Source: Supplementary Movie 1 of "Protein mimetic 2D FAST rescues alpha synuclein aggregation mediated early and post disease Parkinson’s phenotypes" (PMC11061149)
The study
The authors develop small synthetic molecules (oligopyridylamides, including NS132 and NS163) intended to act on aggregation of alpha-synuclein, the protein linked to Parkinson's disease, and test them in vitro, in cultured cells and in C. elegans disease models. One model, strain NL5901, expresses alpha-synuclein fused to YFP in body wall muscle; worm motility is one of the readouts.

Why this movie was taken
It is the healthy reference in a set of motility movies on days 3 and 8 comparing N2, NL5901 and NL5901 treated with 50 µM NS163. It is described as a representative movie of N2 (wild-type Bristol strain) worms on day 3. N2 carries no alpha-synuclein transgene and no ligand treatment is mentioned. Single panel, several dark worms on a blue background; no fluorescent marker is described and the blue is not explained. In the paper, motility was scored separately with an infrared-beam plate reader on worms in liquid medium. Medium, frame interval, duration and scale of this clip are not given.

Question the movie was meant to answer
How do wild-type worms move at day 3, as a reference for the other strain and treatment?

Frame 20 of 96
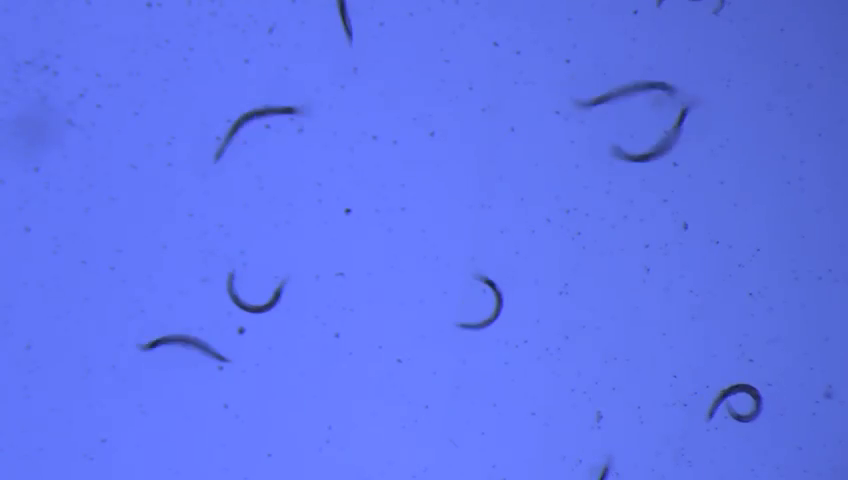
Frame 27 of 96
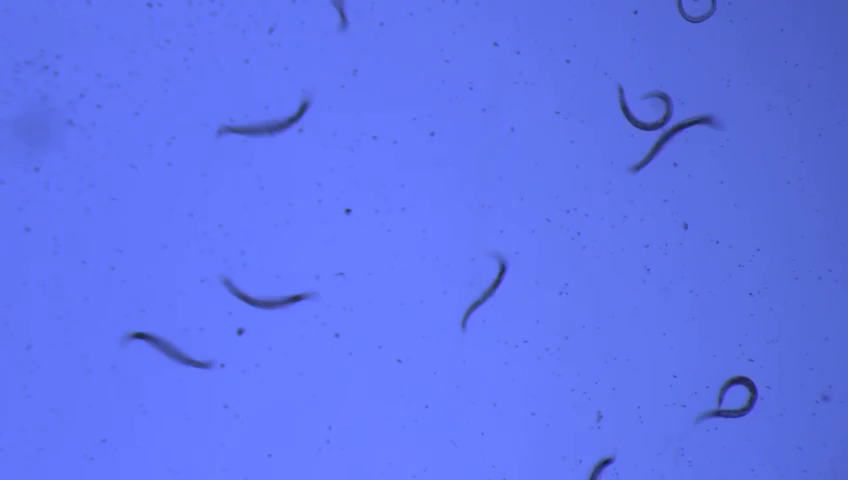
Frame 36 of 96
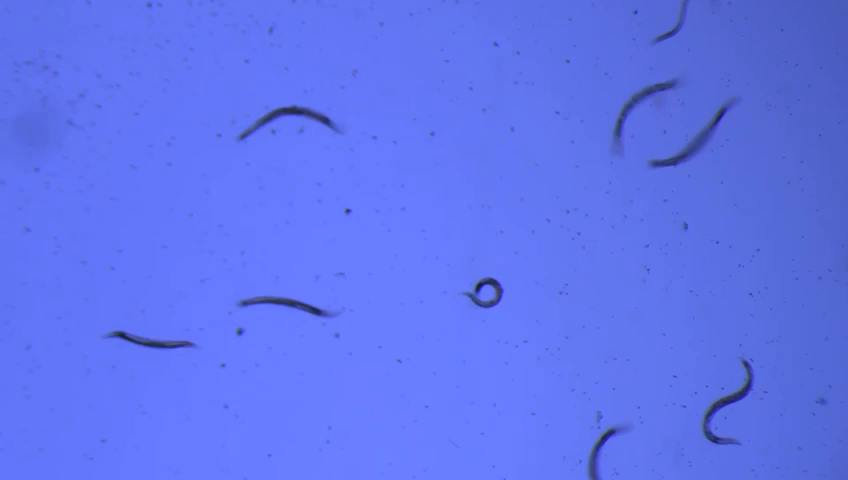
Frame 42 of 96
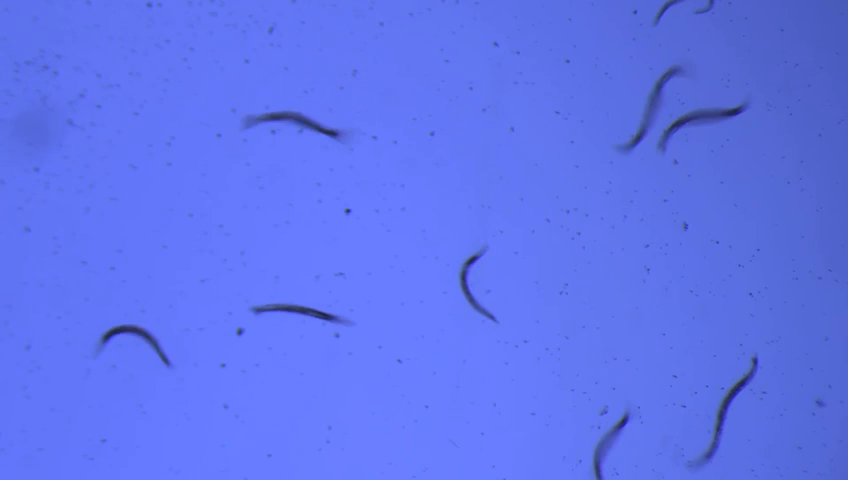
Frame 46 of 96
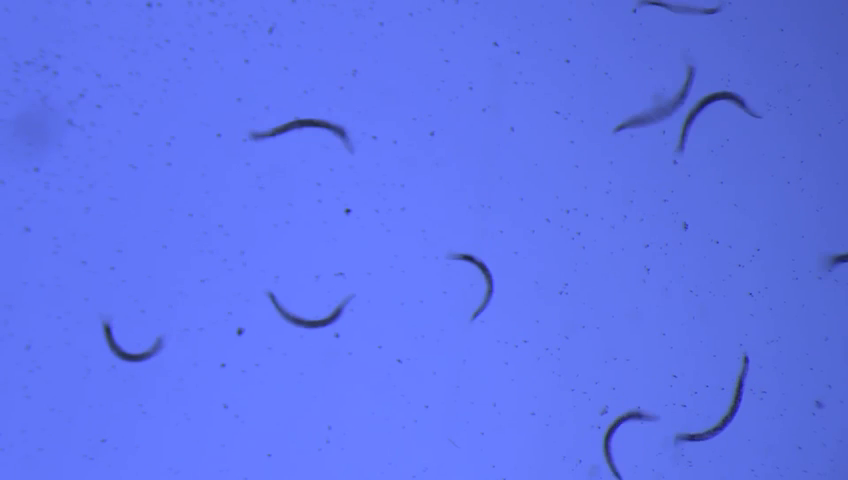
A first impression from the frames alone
A run of one-sided strokes: bends to one side alternate with a straight body instead of the opposite arch. The worm makes U bends near frames 20, 27, 33, 39 and 46. Between the earlier ones it lies nearly straight (22-25, 28-30, 36) where an arch is expected. Full two-sided strokes return afterwards (46-49, 52-55). The notes record a projected shortening at some of the straight spells. A rhythm alternating between one in-plane side and an out-of-plane bend would mean the four muscle quadrants are recruited in an order other than dorsal-ventral. The U-to-U interval also looks longer than the later five-to-six-frame cycle. The quadrant explanation is inference.

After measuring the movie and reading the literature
A swimming worm briefly bends toward the camera
For about four beats one healthy worm's upward bend looks weak, and in three of those four beats the body also looks foreshortened, as if it had bent toward or away from the camera, much like a swimming variant already described in about 30% of wild-type worms.

What cannot be tested comes first. The clip has a single view and shows neither vulva nor muscle activity. It cannot say whether this worm bent left-right or merely rolled, or in what order its muscle quadrants worked.

The reader saw a wild-type worm bend repeatedly to one side and lie straight in between. Viewing every frame shows a milder event, in one worm and over about four beats. The opposite arch weakens without vanishing: 95-123 degrees before, then 74, 16, 35 and 50, then 124. Arches at frames 23-24 and 40 were skipped by the still sheets. The file also appears to lack an interval every five frames, so the apparent slowing is only modest.

Shortening is real in part. Three of the four weak arches have a projected length of 0.71-0.81 of normal, against one of nine later arches at 0.83. The short frames cluster in this episode at four thresholds (scan p 0.006-0.018). They can be seen by eye as sharp, weakly bent, short bodies. An ordinary bend of 134-142 degrees seen edge-on would shorten the body to 0.76-0.79. Straightened images suggest a different face of the body in mid-episode, though I judged that by eye.

Several measurements go against a neat alternation. One weak arch, at frame 35, is not short. Two of five U bends are short too. A planar neighbour gives 5-8 stray flags in 96 frames, so single flags mean little.

Foreshortened, straight-looking worms also occur in all three other movies opened (3 of 6, 3 of 7 and 4 of 5 large tracks, some of them coils). In the NS163-treated day-3 movie a coiled worm turns into a rod and then an ellipse. Beat-by-beat alternation was not tested there.

The source paper does not report this. Fig. 6 and Supplementary Figs 22-25 plot motility of groups of worms only.

The literature describes a close match. Wulffraat et al. 2025 report that about 30% of N2 adults intersperse dorsoventral with left-right bends and appear to flip after each. Their left-right bends are head-biased, which differs from the whole-body shortening here. I put out-of-plane bending at about 80%: 50% for a conducting or roll bout and 30% for passive rotation of the usual bend plane. Weak half-strokes (13%) and sampling or segmentation error (7%) make up the rest. Separate control of muscle quadrants is proposed for sleep flips, but here it remains speculation. The finding is best treated as a probable example of known behaviour.

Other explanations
1. Changing tilt or roll of the ordinary bend plane, no left-right muscle bend (30%). For: 2 of 5 U's are short, and U's at f27 and f38 are weak. Against: a fixed tilt would weaken both sides equally, but f33 and f46 U's stay large while f29 is near straight. Not excluded.
2. Weak or skipped in-plane half-strokes (13%). For: f35 weak but not short (0.87), f36 0.99. Against: 3 of 4 weak arches are short.
3. Sampling plus segmentation error alone (7%). For: missing intervals every five frames; stills skipped two arches; planar worm has scattered false flags. Against: shortening at f23-24 and f29 survives four thresholds and is visible by eye, and the planar worm alternates on the same clock.
4. Interaction with the neighbour: both shorten at f23-24, no contact seen. It could trigger any of the above; untested.

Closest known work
Nearest: PMC12593005 (opened). Same: wild-type N2 in liquid intersperse left-right with dorsoventral bends ('conducting'), about 30% of individuals, and appear to flip after each. Differs: head-biased bends, 1 minute at 30 Hz, vulva used as marker, criterion of 3 or more left-right bends in about 21 dorsoventral bends. This clip has 3 candidate events in one worm and no marker. It cites Bilbao et al. 2018 roll maneuvers, not found in my search and so not read.
PMC5384828 (opened by passages): SIA sublateral neurons proposed to drive the quadrants separately in 180 deg flips, mainly larval sleep. A possible mechanism only.
PMC4102393 (CeleST; listed in checks, not opened).
Left as new: at most the short bout and the whole-body shortening; too little to claim.

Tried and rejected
- Splices and duplicates: none, but periodic jumps imply missing intervals.
- Phase fit for the target and two less planar worms: poor residuals (0.29-0.52), not used as a clock.
- Width-profile asymmetry and mid/peak ratio to tell dorsal from ventral: no stable marker; asymmetry follows the bend.
- First-pass R1/R2 tracks merged after contact, dropped.
- Loss of body from the mask: total darkness nearly constant (CV 0.03), so unlikely.
- Frame-wise Fisher p 0.0006 replaced by the scan test, because frames are dependent and the window was post hoc.
- The f40 bend of +102 and the claim that the planar worm is never flagged were withdrawn after a check.

